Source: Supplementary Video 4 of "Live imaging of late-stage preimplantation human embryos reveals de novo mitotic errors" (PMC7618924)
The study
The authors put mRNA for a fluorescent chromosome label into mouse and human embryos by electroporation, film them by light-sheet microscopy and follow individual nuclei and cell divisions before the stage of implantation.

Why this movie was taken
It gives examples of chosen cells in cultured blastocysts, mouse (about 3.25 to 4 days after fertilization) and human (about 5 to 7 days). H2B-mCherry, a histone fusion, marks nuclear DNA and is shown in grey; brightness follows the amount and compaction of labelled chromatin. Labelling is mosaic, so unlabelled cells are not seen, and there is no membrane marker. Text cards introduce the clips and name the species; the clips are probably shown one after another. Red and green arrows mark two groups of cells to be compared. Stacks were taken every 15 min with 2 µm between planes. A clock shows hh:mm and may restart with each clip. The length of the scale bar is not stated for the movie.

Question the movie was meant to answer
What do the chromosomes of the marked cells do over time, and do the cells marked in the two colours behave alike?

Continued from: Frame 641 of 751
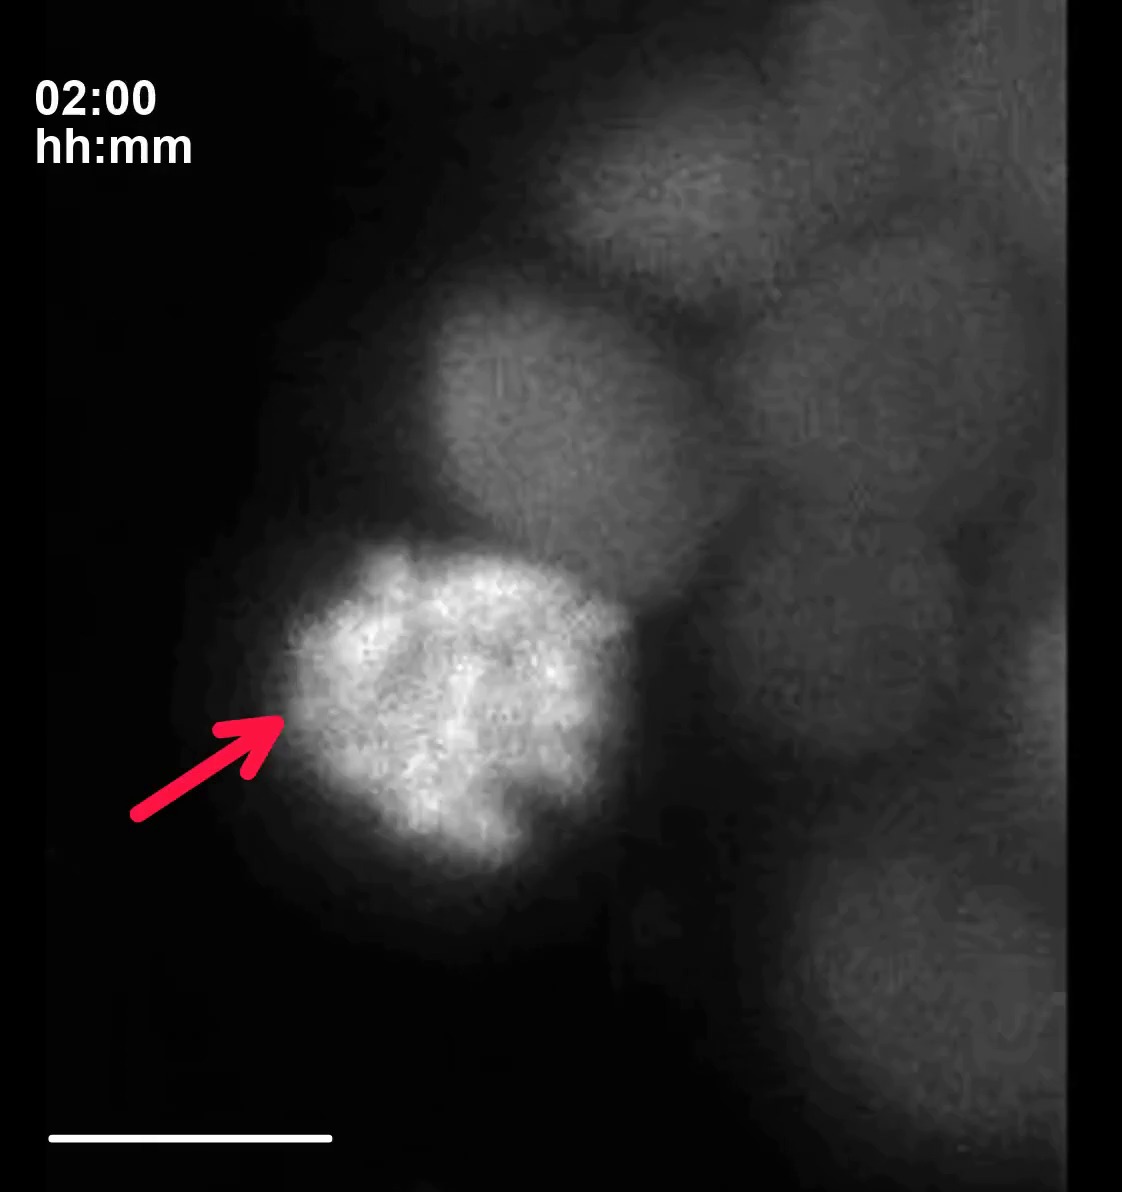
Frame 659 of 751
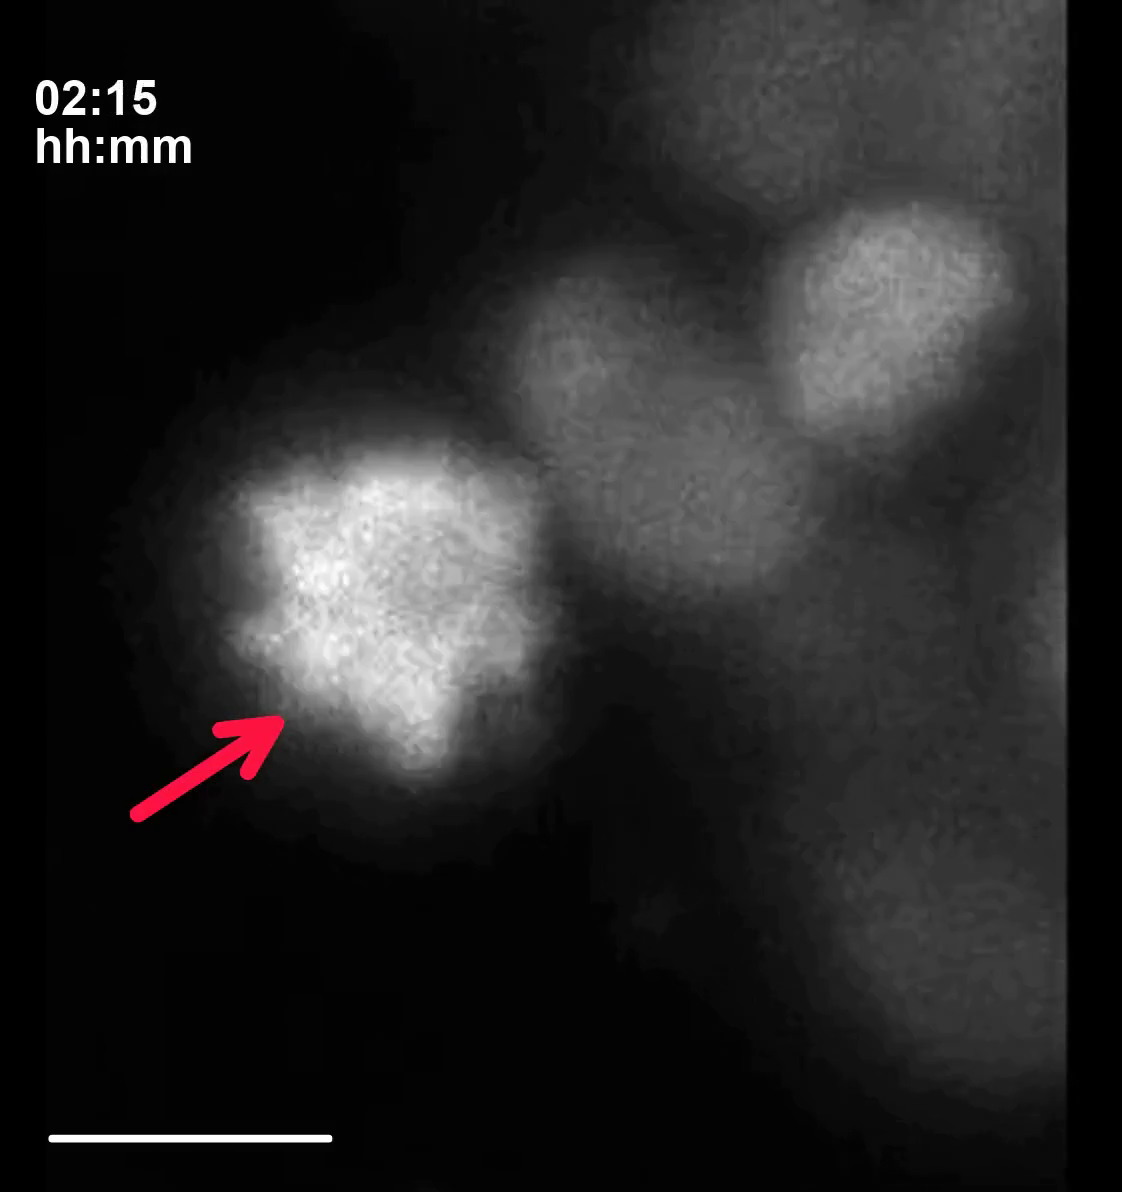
The red-marked human cell is still in mitosis, and its chromosomes briefly gather into a rosette before losing that order. The mottled mass at 02:00 becomes a smaller H2B-mCherry ring by 02:15, with a dimmer centre and short arms pointing outward. The mottling was therefore probably not the start of decondensation. In other cells, such a rosette forms when kinetochores gather around the spindle while chromosome arms are pushed outward.

By the next image the centre has largely filled, and the outline is angular, with one thick arm protruding. Unstable kinetochore attachments could explain why the ring, like the one at 00:30, does not last, but tilting could also hide it. A plate seen end-on would look similar, so my statement that this cell has not aligned its chromosomes was too firm. There is still one condensed mass, so neither anaphase nor slippage has occurred.

A neighbour now shows a bright, compact body where nuclei were pale one image earlier. It may be chromatin condensing at mitotic entry, although a nucleus moving into the focal depth could look the same.

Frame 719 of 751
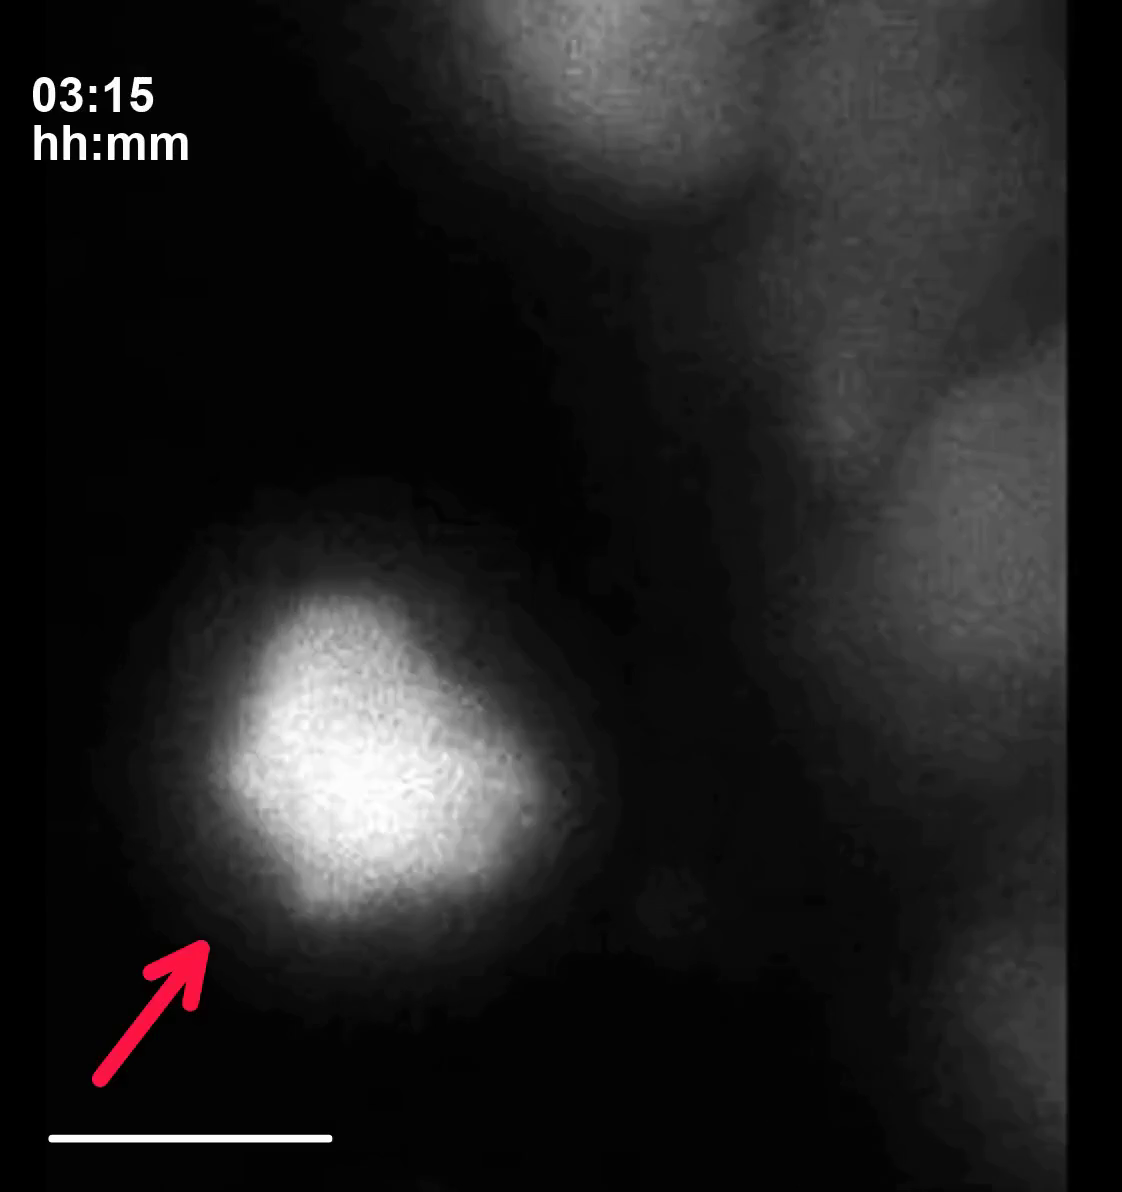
A green-marked human neighbour divides normally while the red-marked cell stays in mitosis. The neighbour's chromatin narrows into a plate-like band at 02:30, then two compact H2B-mCherry masses lie on either side of where it was, along an axis roughly perpendicular to the band. Separase has probably cut cohesin, and the spindle has pulled the sisters apart. By 02:45 they are much paler, consistent with decondensation, although one is barely visible and may have changed depth. The bright, compact body in the last note was therefore probably this cell already in mitosis.

So at least one neighbour under the same conditions can satisfy its checkpoint, which favours a cell-specific fault. The red-marked chromatin goes from a rounded disc to an angular mass at 03:00. By 03:15 it is a star with a bright core and projecting arms, then one image later a smoother triangular mass. Chromosomes may be clustering as mitotic exit begins, but tilting or defocus could also smooth them. Without dimming or nuclear rounding, slippage is not yet shown.

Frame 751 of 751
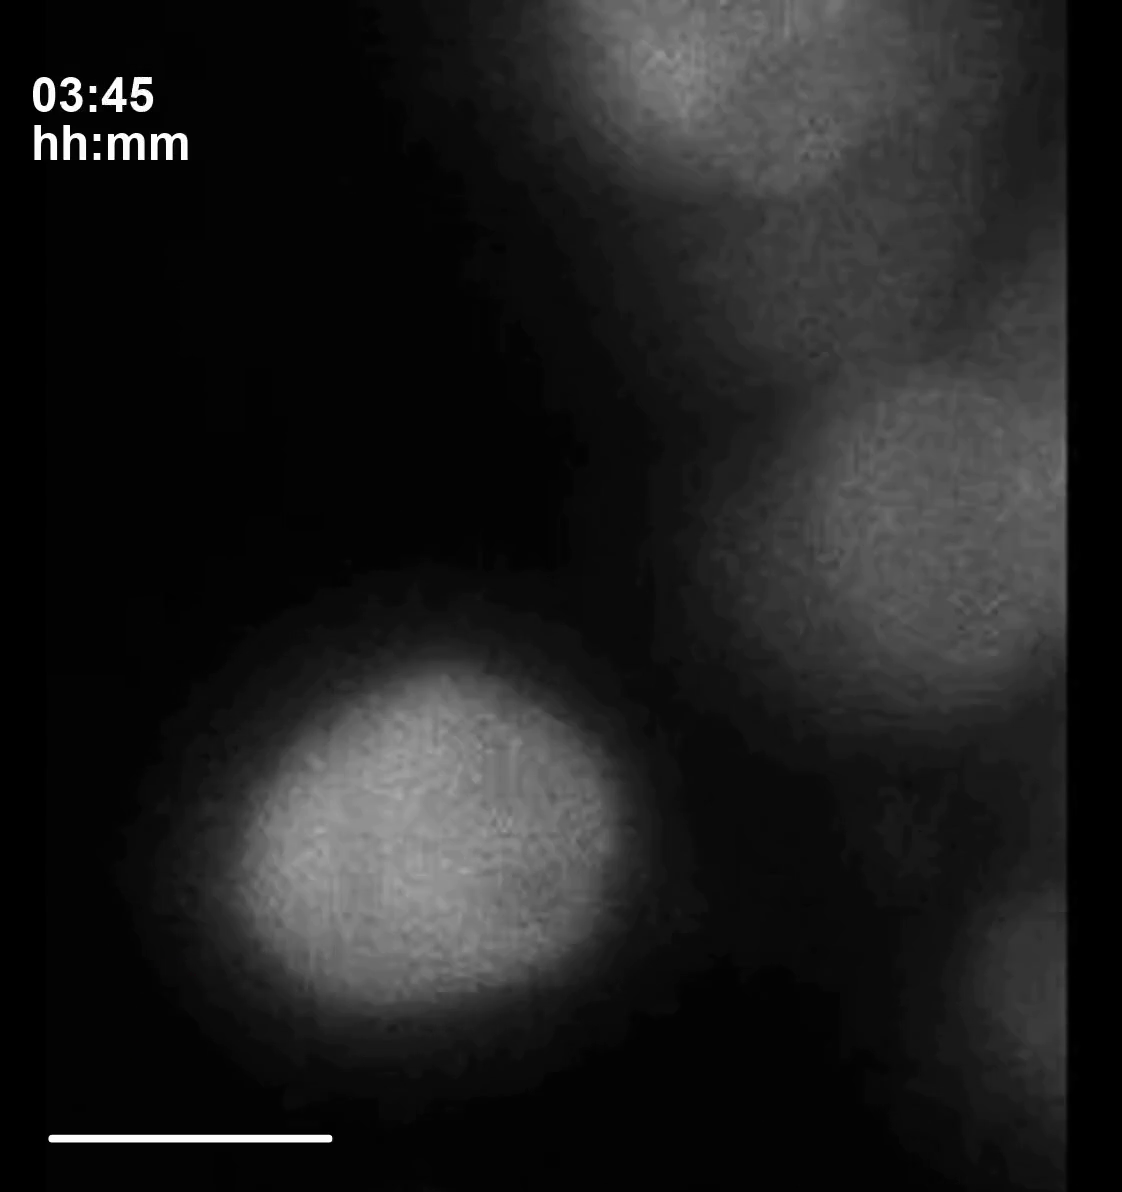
The red-marked human cell leaves mitosis without separating its chromosomes, which is mitotic slippage. At 03:30 its bright triangular H2B-mCherry mass gives way to a paler, round one. This then widens into a single smooth, oval nucleus by 03:45, about 1.3 scale bars long, with no sister set in view. Its area grows by about half while it dims. Progressive swelling and rounding make a mere change in depth unlikely, and suggest that the smoothing at 03:15 was chromosomes clustering as exit began. Cdk1 activity has probably fallen, allowing an envelope to re-form and nuclear import to enlarge the nucleus. The cell is then probably tetraploid, although brightness cannot measure that and a second set could be hidden.

Exit is fast, within two or three stacks. The clock gives about 3.5 hours in mitosis, against about nine in the mouse cell, but it is out of step with the images in both clips. Counting one stack per image gives about 5.8 and 7.5 hours, so a large species difference in arrest time is not shown. No micronuclei are visible here. In both species the red-marked cell slips while its green-marked neighbour divides; why, and what becomes of the slipped cell, is not shown.

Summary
Blastocyst cells normally wait in mitosis until every kinetochore is attached. APC/C then triggers sister separation and Cdk1 activity falls, so two nuclei re-form. H2B-mCherry shows the chromatin side of this; the checkpoint and spindle steps are inferred.

In the mouse clip, the green-marked cell goes from plate to two chromatin masses between 00:45 and 01:00, and has two rounded nuclei by 01:30. The red-marked cell, condensed by 00:00, forms a thick plate by 01:00. From about 03:15 its chromosomes scatter and partly regroup, and by 07:15 they form a central mass with two outlying clusters. It decondenses from 09:15 and is one smooth nucleus by 10:30. Several unmarked neighbours divide meanwhile.

In the human clip, the red-marked cell condenses by 00:00 and cycles through rings, notched masses and stars. The green-marked neighbour divides around 02:30. The red-marked cell decondenses from 03:30, leaving one oval nucleus at 03:45, probably tetraploid.

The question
The two groups do not behave alike. Green-marked cells align their chromosomes, separate them into two sets and decondense them (mouse, frames 85–153; human, frames 659–719). Red-marked cells condense, stay mitotic and return to interphase as one nucleus (mouse, frames 119–383; human, frames 581–751), as expected for mitotic slippage.

The movie answers clearly for chromatin behaviour in these chosen cells, but only partly for mechanism. It shows one red-marked and one green-marked cell per species. Checkpoint activity, cyclin B, DNA content and cytokinesis are not measured, a second chromatin set could lie out of view, and the arrows already carry the authors' classification. The clock also advances out of step with the images, so order is secure but durations are not.

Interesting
First, the red-marked mouse cell gathers outlying chromatin on both sides of its plate before slipping. In human cell lines held in mitosis, partial loss of cohesion scatters chromosomes from the plate, and such cells can later exit without a normal anaphase (PMC3149067). Failed congression would also fit here. I am confident of the scattering, not of its cause. Labelled kinetochores would distinguish single chromatids from paired sisters, and a lamin marker would reveal micronuclei.

Second, an unmarked mouse cell shows a similar three-part arrangement and by 09:15 leaves one nucleus with small bodies beside it. The fault may be shared, but that nucleus is the size of a single normal daughter, so a faulty anaphase with its sister hidden is as likely as slippage. The embryo's rearrangement near 08:00 also breaks its tracking, so confidence is low. Full-depth tracking, with label and light dose varied, would test this and whether imaging contributes.

Third, the human cell slips without a clearly lasting plate, whereas the mouse cell held one. The clocks suggest about 3.5 against nine hours in mitosis, but counting one 15-min stack per image gives about 5.8 against 7.5 hours. With one cell each, no species difference in arrest time can be claimed. A cyclin B reporter in many cells, with verified time stamps and with and without checkpoint inhibition, would test it.

